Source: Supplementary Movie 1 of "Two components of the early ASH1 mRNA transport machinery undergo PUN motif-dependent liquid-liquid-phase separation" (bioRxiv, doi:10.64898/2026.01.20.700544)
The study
The authors use purified recombinant proteins to test how Loc1p, a nuclear RNA-binding protein of Saccharomyces cerevisiae, interacts with She2p, the RNA-binding protein that recognises ASH1 mRNA, and what the two do when mixed in a test tube, with or without nucleic acid.

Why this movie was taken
It belongs to the physical characterisation of the objects seen in a Loc1p and She2p mixture. There are no cells. It is a single grey-level view that appears to be unlabelled light microscopy, so brightness reflects optics and focus, not a fluorescent marker. In the paper's general protocol, equal amounts of both proteins are mixed in buffer (pH 7.8, 50 to 250 mM NaCl), without crowding agents, and imaged on cleaned glass about 5 min later at room temperature. The exact concentration and salt for this movie, the frame interval and the scale are not given, and no clock or scale bar is visible in the frames supplied.

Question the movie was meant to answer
What is the physical character of the objects in the mixture, judged from their shape, movement and behaviour towards one another over time?

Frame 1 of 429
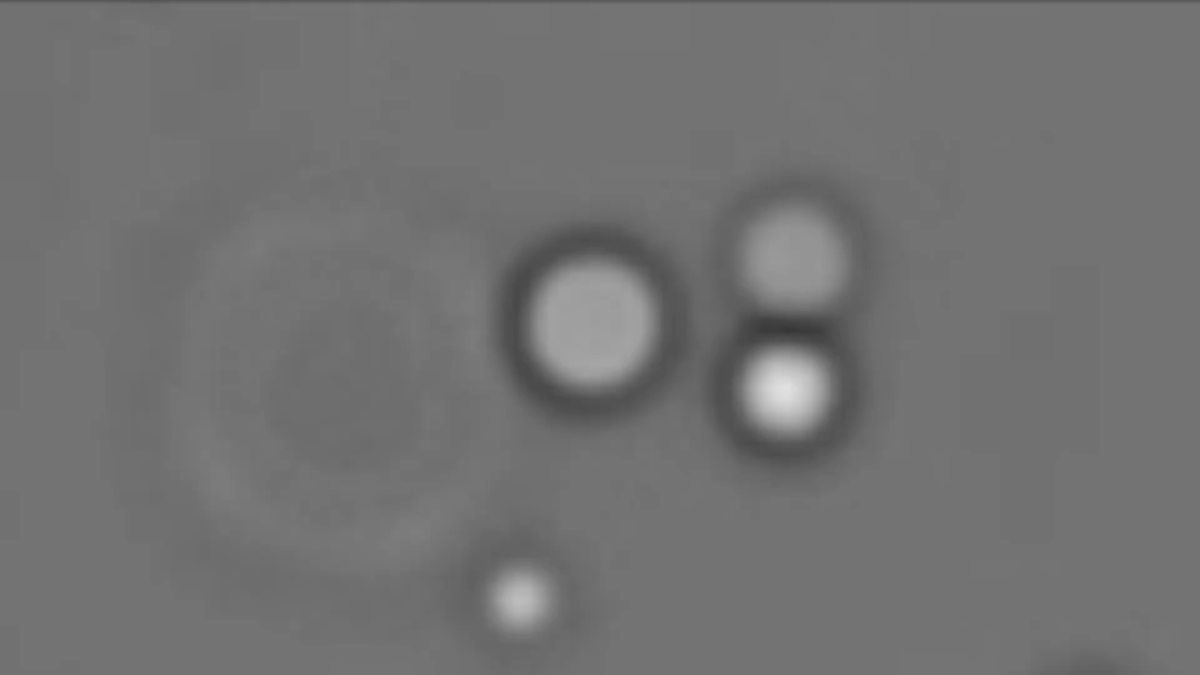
In this cell-free mixture, Loc1p and She2p have probably separated from the buffer into protein-rich condensates. In yeast, She2p, which assembles as a tetramer, binds ASH1 mRNA in the nucleus, and Loc1p joins and is known to stabilise that complex. In the cytoplasm She3p takes over and links the RNA to the myosin Myo4p for transport to the bud tip. Loc1p is disordered and carries repeated positively charged nucleic-acid-binding motifs. In earlier work it formed condensates with RNA but not on its own (PMC11662656), so here it probably needs a partner, and it could plausibly bridge many She2p tetramers through weak, multivalent contacts. Nothing in the movie identifies what each body contains.

At the start, the mixture holds several separate, smooth, round bodies of different sizes, with no visible structure in the buffer between them. Such roundness suggests that interfacial tension has minimised their surface, unlike the ragged clumps typical of aggregates. Two neighbours lie close, but a gap of about one radius still separates their outlines and only their dark optical rims meet. A large faint ring probably marks another body well out of focus, so the bodies likely lie at different heights and their brightness does not report protein density.

Gelled spheres could look the same. The test is whether touching bodies fuse, and how fast they round up.

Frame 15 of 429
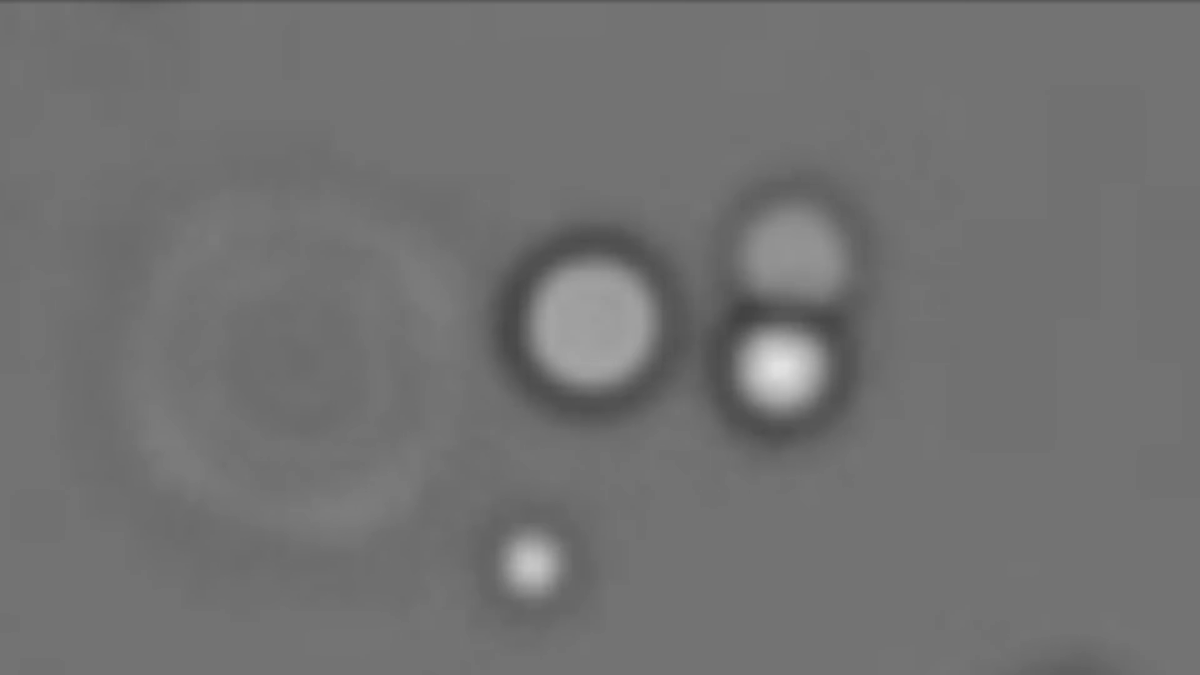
The bodies are moving independently, and none has fused. The smallest wanders first one way and then back, while the bright member of the close pair moves toward its partner. Movement that reverses and differs between bodies fits thermal Brownian motion better than a shared flow. The out-of-focus body shifts more steadily, away from the large sharp one, so weak local drift may add to its motion.

The large sharp body and the upper member of the pair hold their positions throughout. They have probably settled on or stuck to the glass, while the mobile ones remain suspended above it. Their outlines stay circular, with no sign of sideways spreading.

The pair's centres are now closer, and the bright body's dark rim cuts into its partner's lower edge. A clear gap still lies between the two bodies themselves, so this is overlap of their optical rims and neither contact nor fusion. Liquid and gelled spheres therefore both remain possible.

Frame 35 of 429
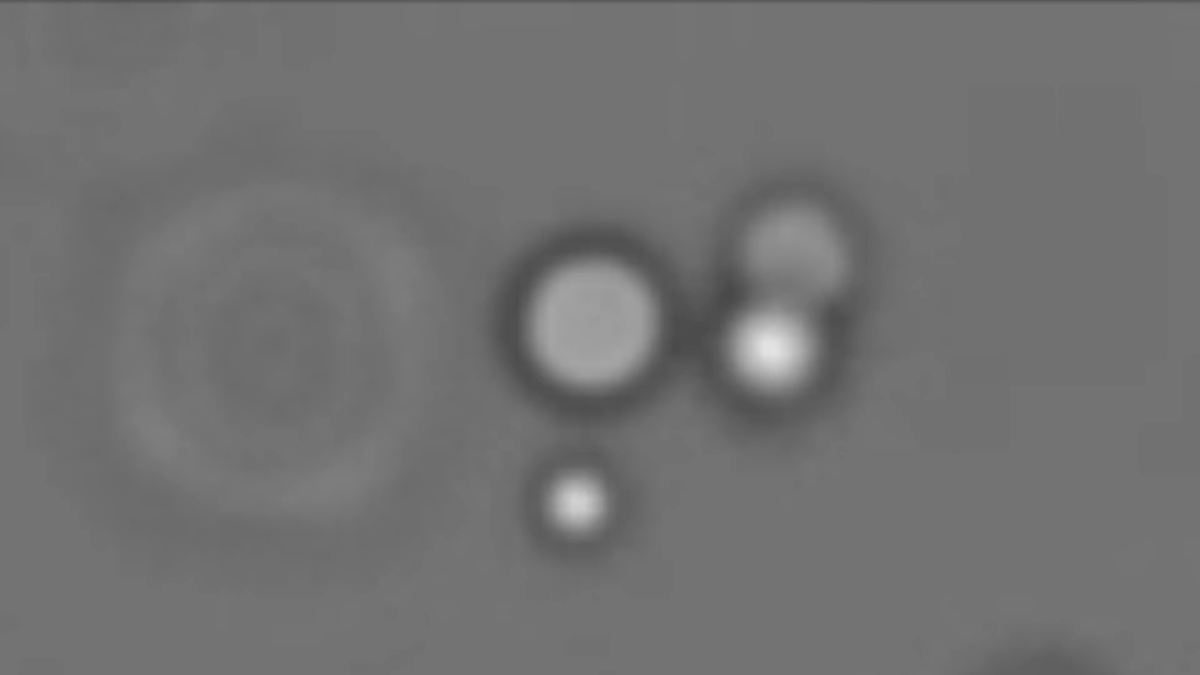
The condensates are still diffusing separately, and the close pair has come nearer without fusing. The bright member jitters beside its partner for much of the interval, then closes most of the remaining gap and shifts slightly toward the large body. The dark band between the pair fades as their optical rims overlap, but the bright body stays round and its partner keeps its position. Their outlines are only just short of meeting, so the absence of a neck does not yet test whether the material is liquid.

The smallest body approaches the large one in an irregular path, reversing sideways on the way. All the mobile bodies share some net movement in the same direction, which strengthens the case for weak drift beneath Brownian motion. The large body and the upper partner remain fixed, consistent with attachment to the glass. Liquid and gel are still not separated.

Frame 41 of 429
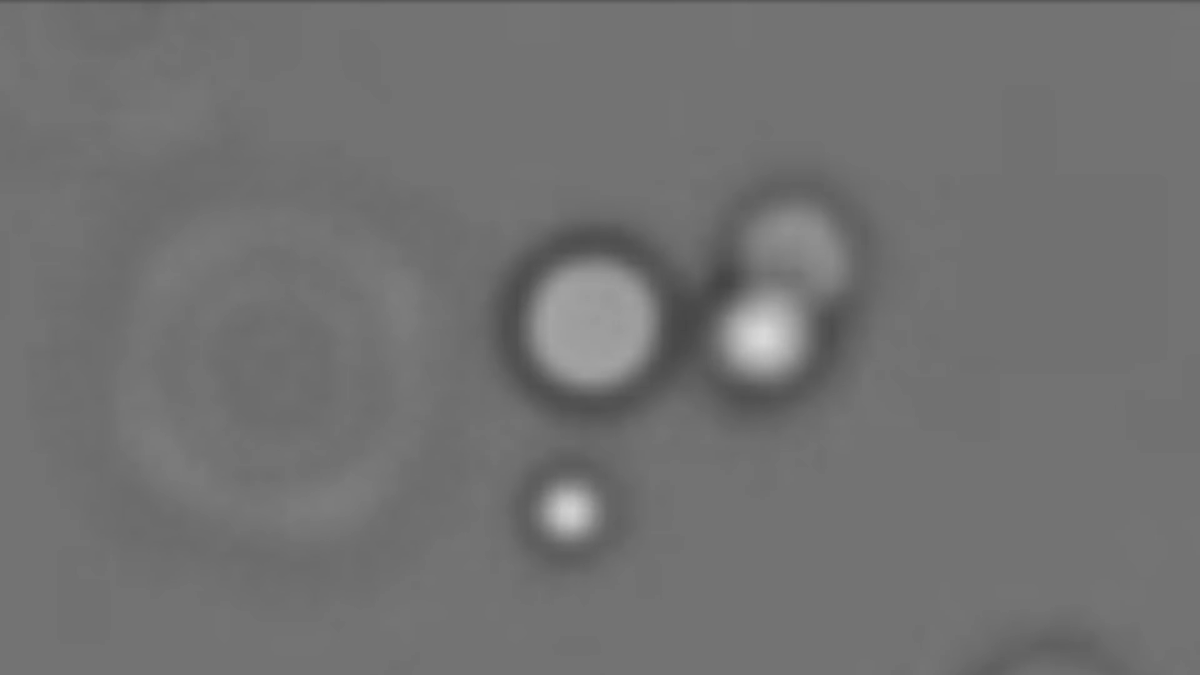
The condensates are still moving by Brownian motion, and the close pair now reaches the point where the two outlines meet. The bright member steps further onto its partner's lower edge and toward the large body, then stays there. Its bright core becomes slightly broader and less peaked, and its side facing the partner blends into it. That could be a first contact or the start of a joining neck, but overlapping optical rims or a small change in height would look much the same. The partner stays in place, and the two centres remain distinct, so coalescence is not shown.

The smallest body first shifts slightly toward the large one, then moves away from it. The out-of-focus body moves in that same outward direction, while another at the field's lower edge comes further into view the opposite way. These opposed movements weaken my earlier case for a shared drift. The large body remains round and fixed, probably held at the glass. Liquid and gel remain unresolved.

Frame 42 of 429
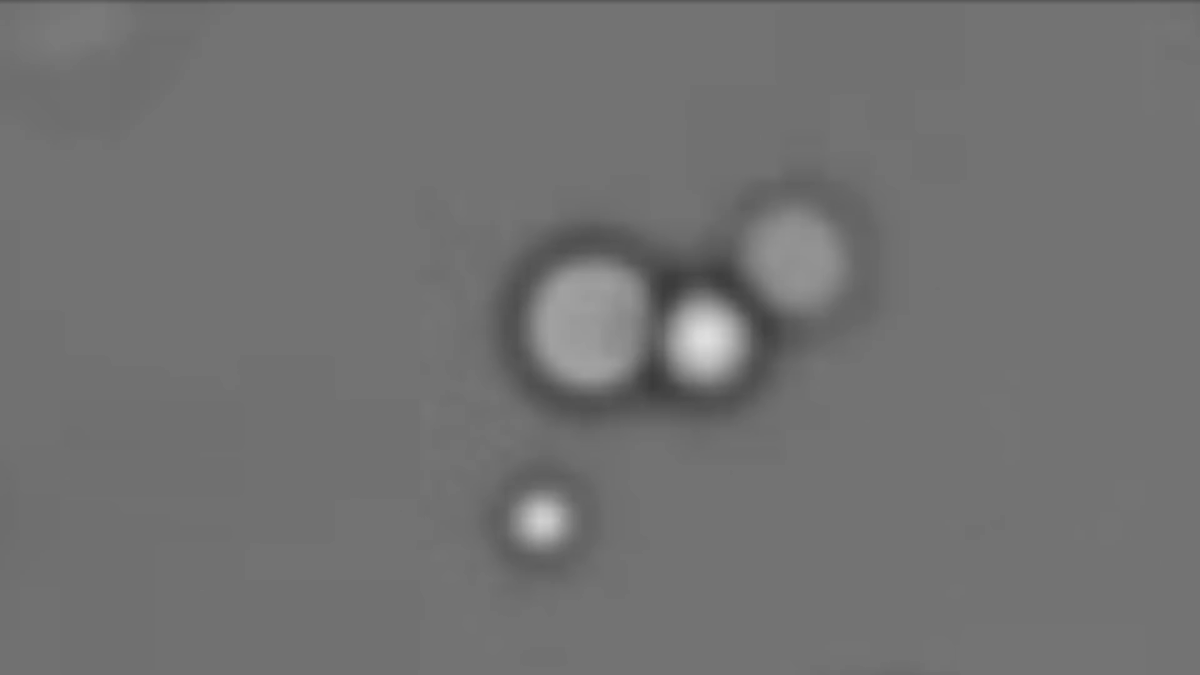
The mobile bright condensate has left its upper partner without fusing and now lies close beside the large one. The upper partner regains a complete round outline in the same place, so the blended edge I noted at frame 41 was not a lasting bridge. Either the two crossed at different heights or they touched only briefly.

The new pair is close but not yet joined. A narrow gap of buffer, about a third of the bright body's radius, still separates the outlines. The large body's facing side looks flattened because the neighbour's dark optical rim darkens it, and the same effect makes the bright body look slightly elongated along the boundary.

The bright body's step is unusually large, and the big out-of-focus ring vanishes at once while the smallest body shifts only modestly. Time was probably skipped here, so this jump cannot give a speed. If the two now meet, liquid drops should merge and round up.

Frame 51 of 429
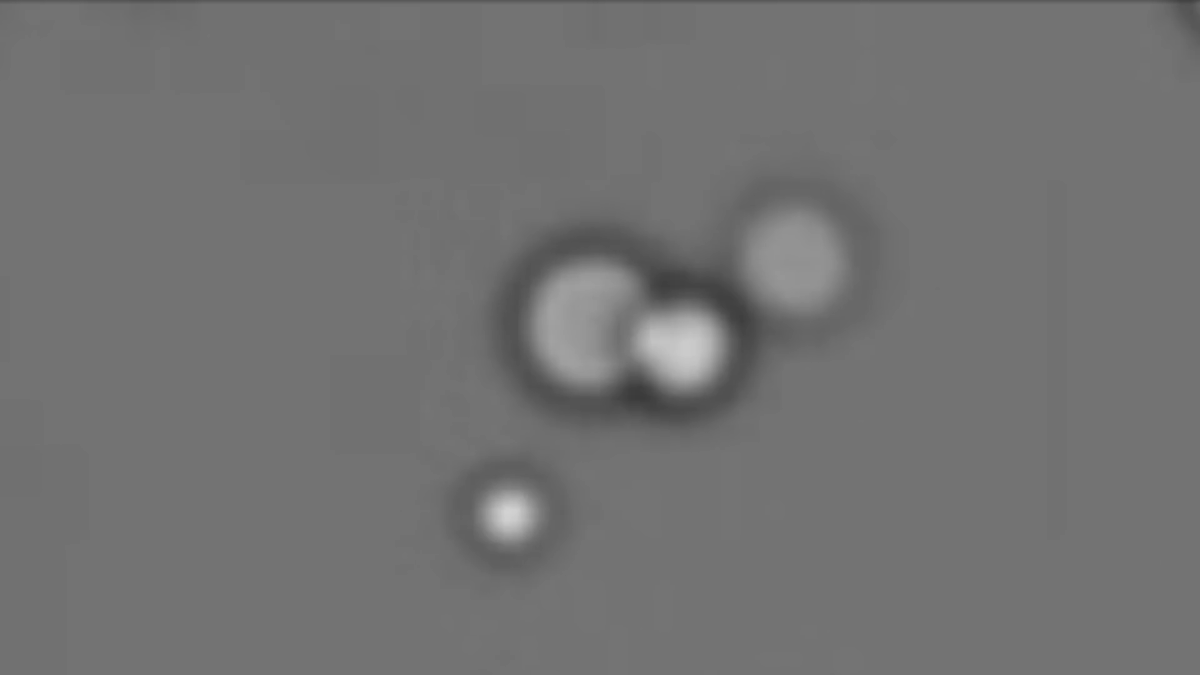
The mobile bright condensate makes contact with the large one and stays with it, as sticky or fusing droplets would. By about frame 45 the two outlines meet, and a bright point appears at the junction and points into the large body. It could be a young neck between the drops or one curved body focusing light from the other. The bright body then swings a short way around the large one's perimeter, carrying the point with it, and settles by frame 51. The contact was therefore slippery or its bridge still weak at first. Through this swing the distance between the centres falls slightly and never rebounds, which fits attachment better than a body passing by at another height.

The large body keeps its place and its round far side. Both lobes remain distinct with deep notches between them, so coalescence, if it has begun, is at its earliest stage.

The smallest body drifts away from the pair with small reversals, consistent with Brownian motion, and the upper partner stays fixed. Liquid or gel remains open.

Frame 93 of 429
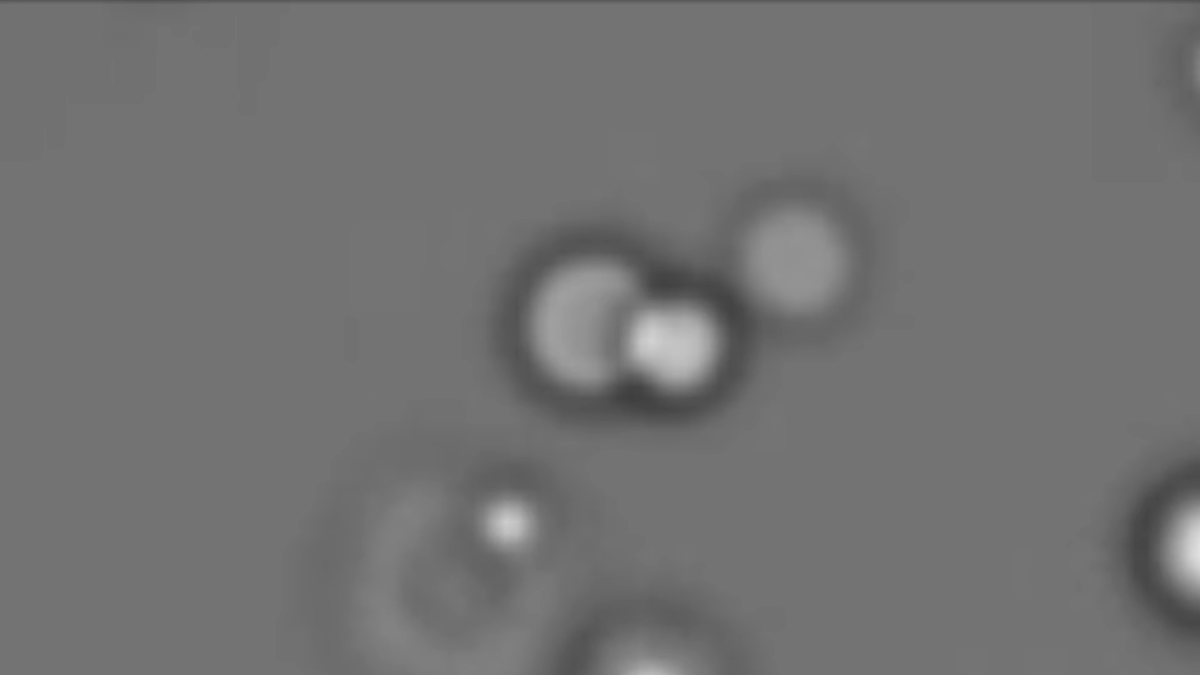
The mobile bright condensate no longer wanders around the large one but is slowly drawn into it, which favours early coalescence of very viscous drops. Its direction from the large body stays constant while the pair shortens steadily, by about 4 percent over the interval, and the large body's far edge stays in place. A loosely held body should jitter about its position, whereas interfacial tension acting on a joined pair should give this one-way approach. Both lobes keep distinct outlines and notches, so the bridge is still narrow, and a bright body settling down its partner's shoulder is not excluded. Merging is slow compared with the motion around it.

The smallest body shifts early, then stops, perhaps caught by the glass. Several condensates enter from the field's edges, so they arrive by transport rather than forming here. One, far out of focus, slides across the smallest without displacing it, confirming that bodies occupy different heights.

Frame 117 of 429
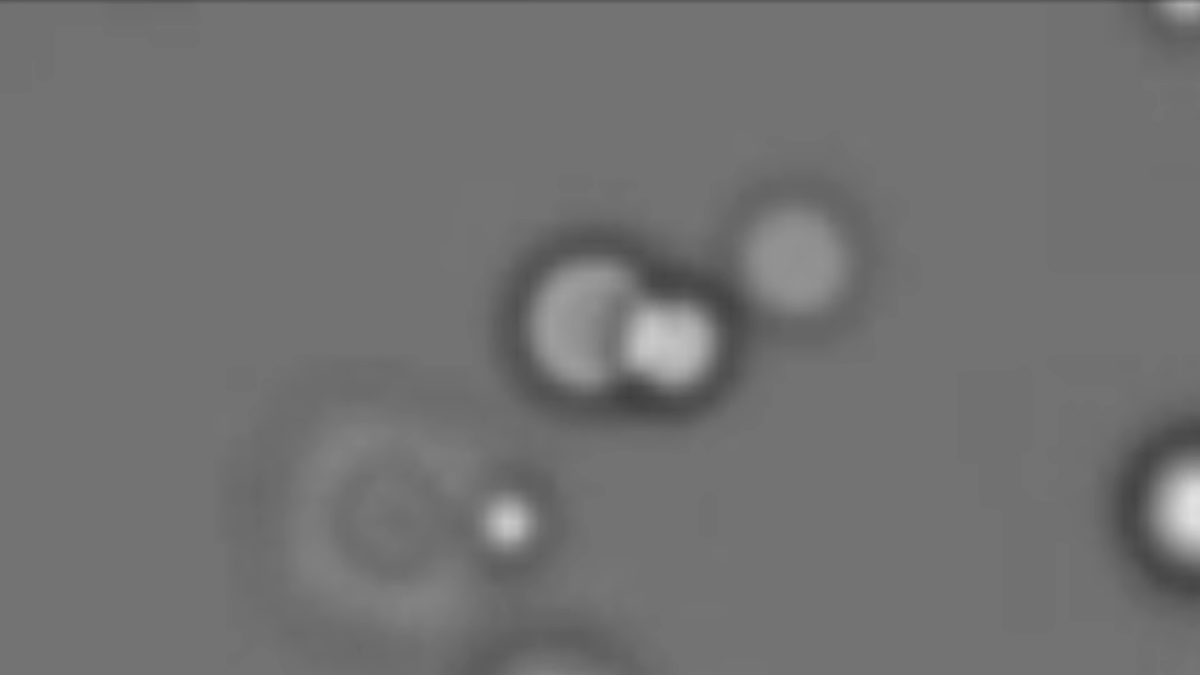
The joined pair keeps drawing together at about the same pace while freely suspended condensates diffuse around it, so slow coalescence remains the favoured reading. The pair shortens by a further 2 to 3 percent with no clear reversal, and the bright body's inner point blends into its core, so the face toward its partner looks smoother. Notches remain on both sides and the large body's far edge has not moved, so the pair is far from one sphere. The bright body settling down its partner's shoulder, with a matching shift in focus, would be hard to tell from this.

The smallest body now holds one position throughout, supporting capture by the glass. Just beside it, the far out-of-focus body slides away, and a condensate at the field's side edge moves in and out repeatedly, as Brownian motion predicts. The buffer therefore still allows free movement, and the stillness of the smallest body probably comes from attachment. Whether the condensates are liquid or partly gelled remains open.

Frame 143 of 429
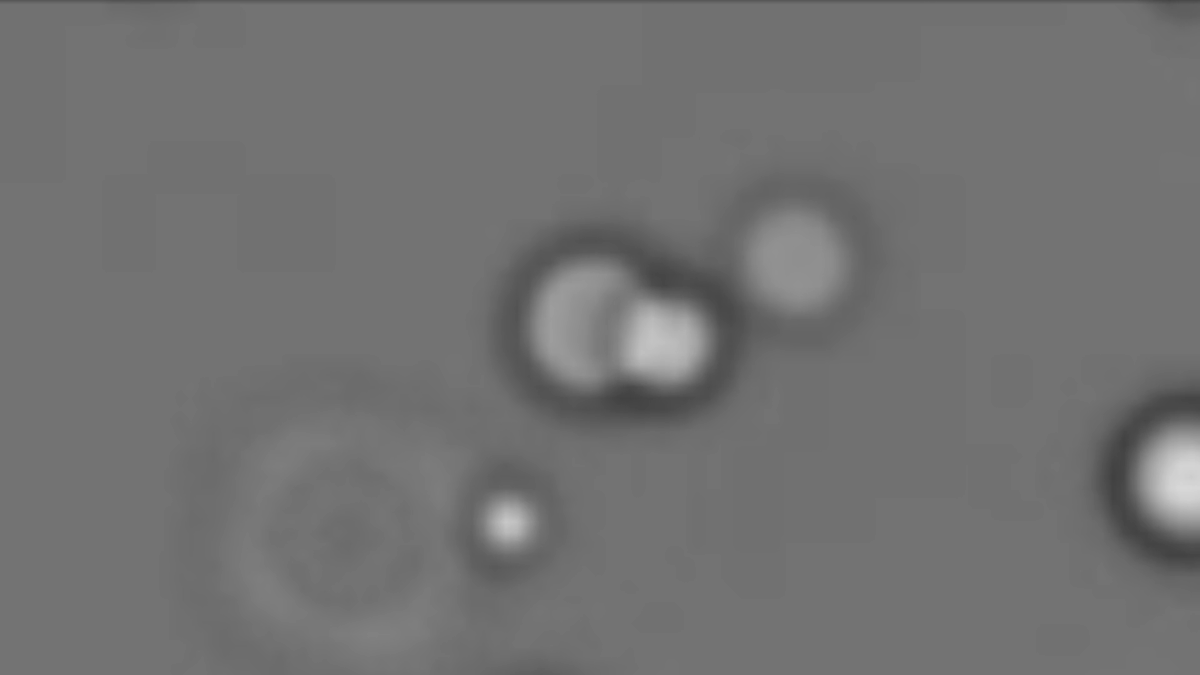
The lodged pair is slowly drawing together, and the steady direction of that creep now gives slow coalescence slightly more weight. The bright condensate shifts a little further into the large one, shortening the pair, while the large body's far edge stays put. Brownian motion of a loosely held body should also produce reversals, so a persistent pull, such as interfacial tension working against a very viscous interior, is plausible. The bright body could equally be settling down its partner's shoulder. The dark crescent inside the large body and the notches on either side remain, so a shared interior is not demonstrated.

The surrounding buffer stays fluid: the bright condensate at the field's side edge moves in, out and in again while also travelling along that edge. The far out-of-focus body drifts away from the smallest one, its rings widening and fading as it probably moves further from focus. The smallest body and the former upper partner remain fixed, consistent with attachment to the glass.

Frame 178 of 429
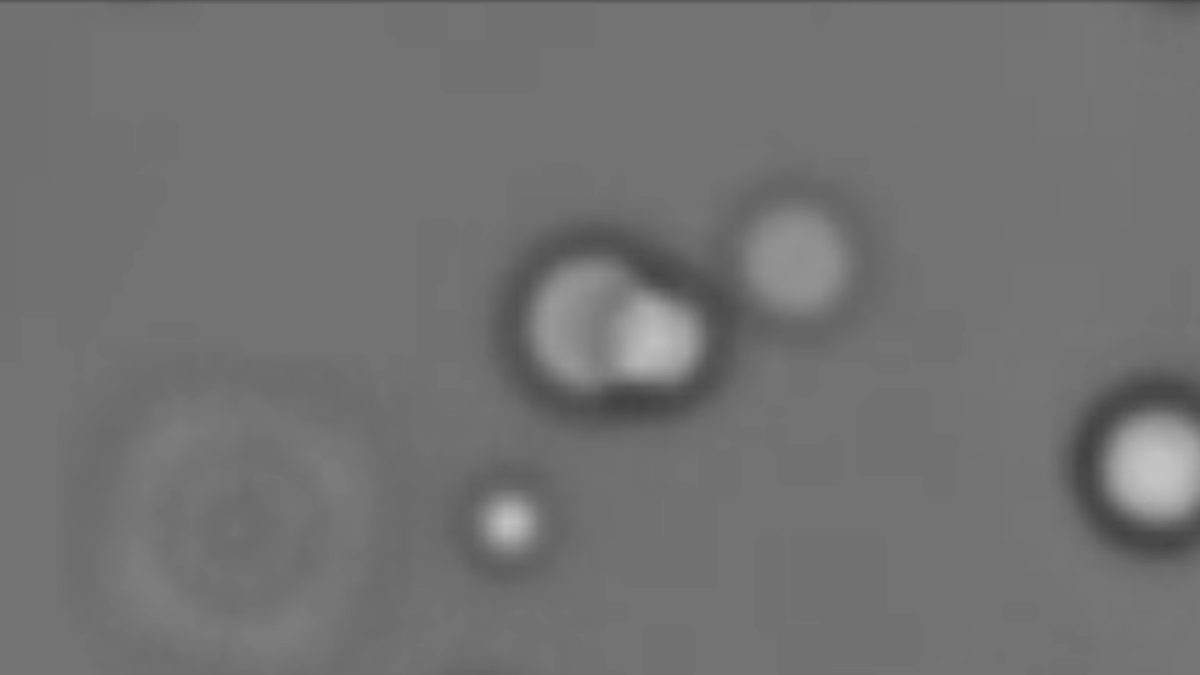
The lodged pair continues to draw together, and its common outline is getting smoother, as expected if interfacial tension is slowly pulling two very viscous condensates into one. The bright body moves a little further into the large one, the notch on the side facing the former upper partner becomes shallower, and the dark rim around both now follows a more continuous egg-shaped contour. The large body's far edge still has not moved, and the crescent inside it persists, though weaker, so a shared interior is likely but unproven.

The bright member also dims toward its partner's grey level. Mixing is one reading, but the condensate at the field's side edge dims and broadens too without touching anything visible, probably by changing height. Settling could therefore explain part of the pair's change.

That edge condensate and the far out-of-focus body still move with reversals, while the smallest body and former upper partner stay fixed. Any merging is thus far slower than diffusion through the buffer.

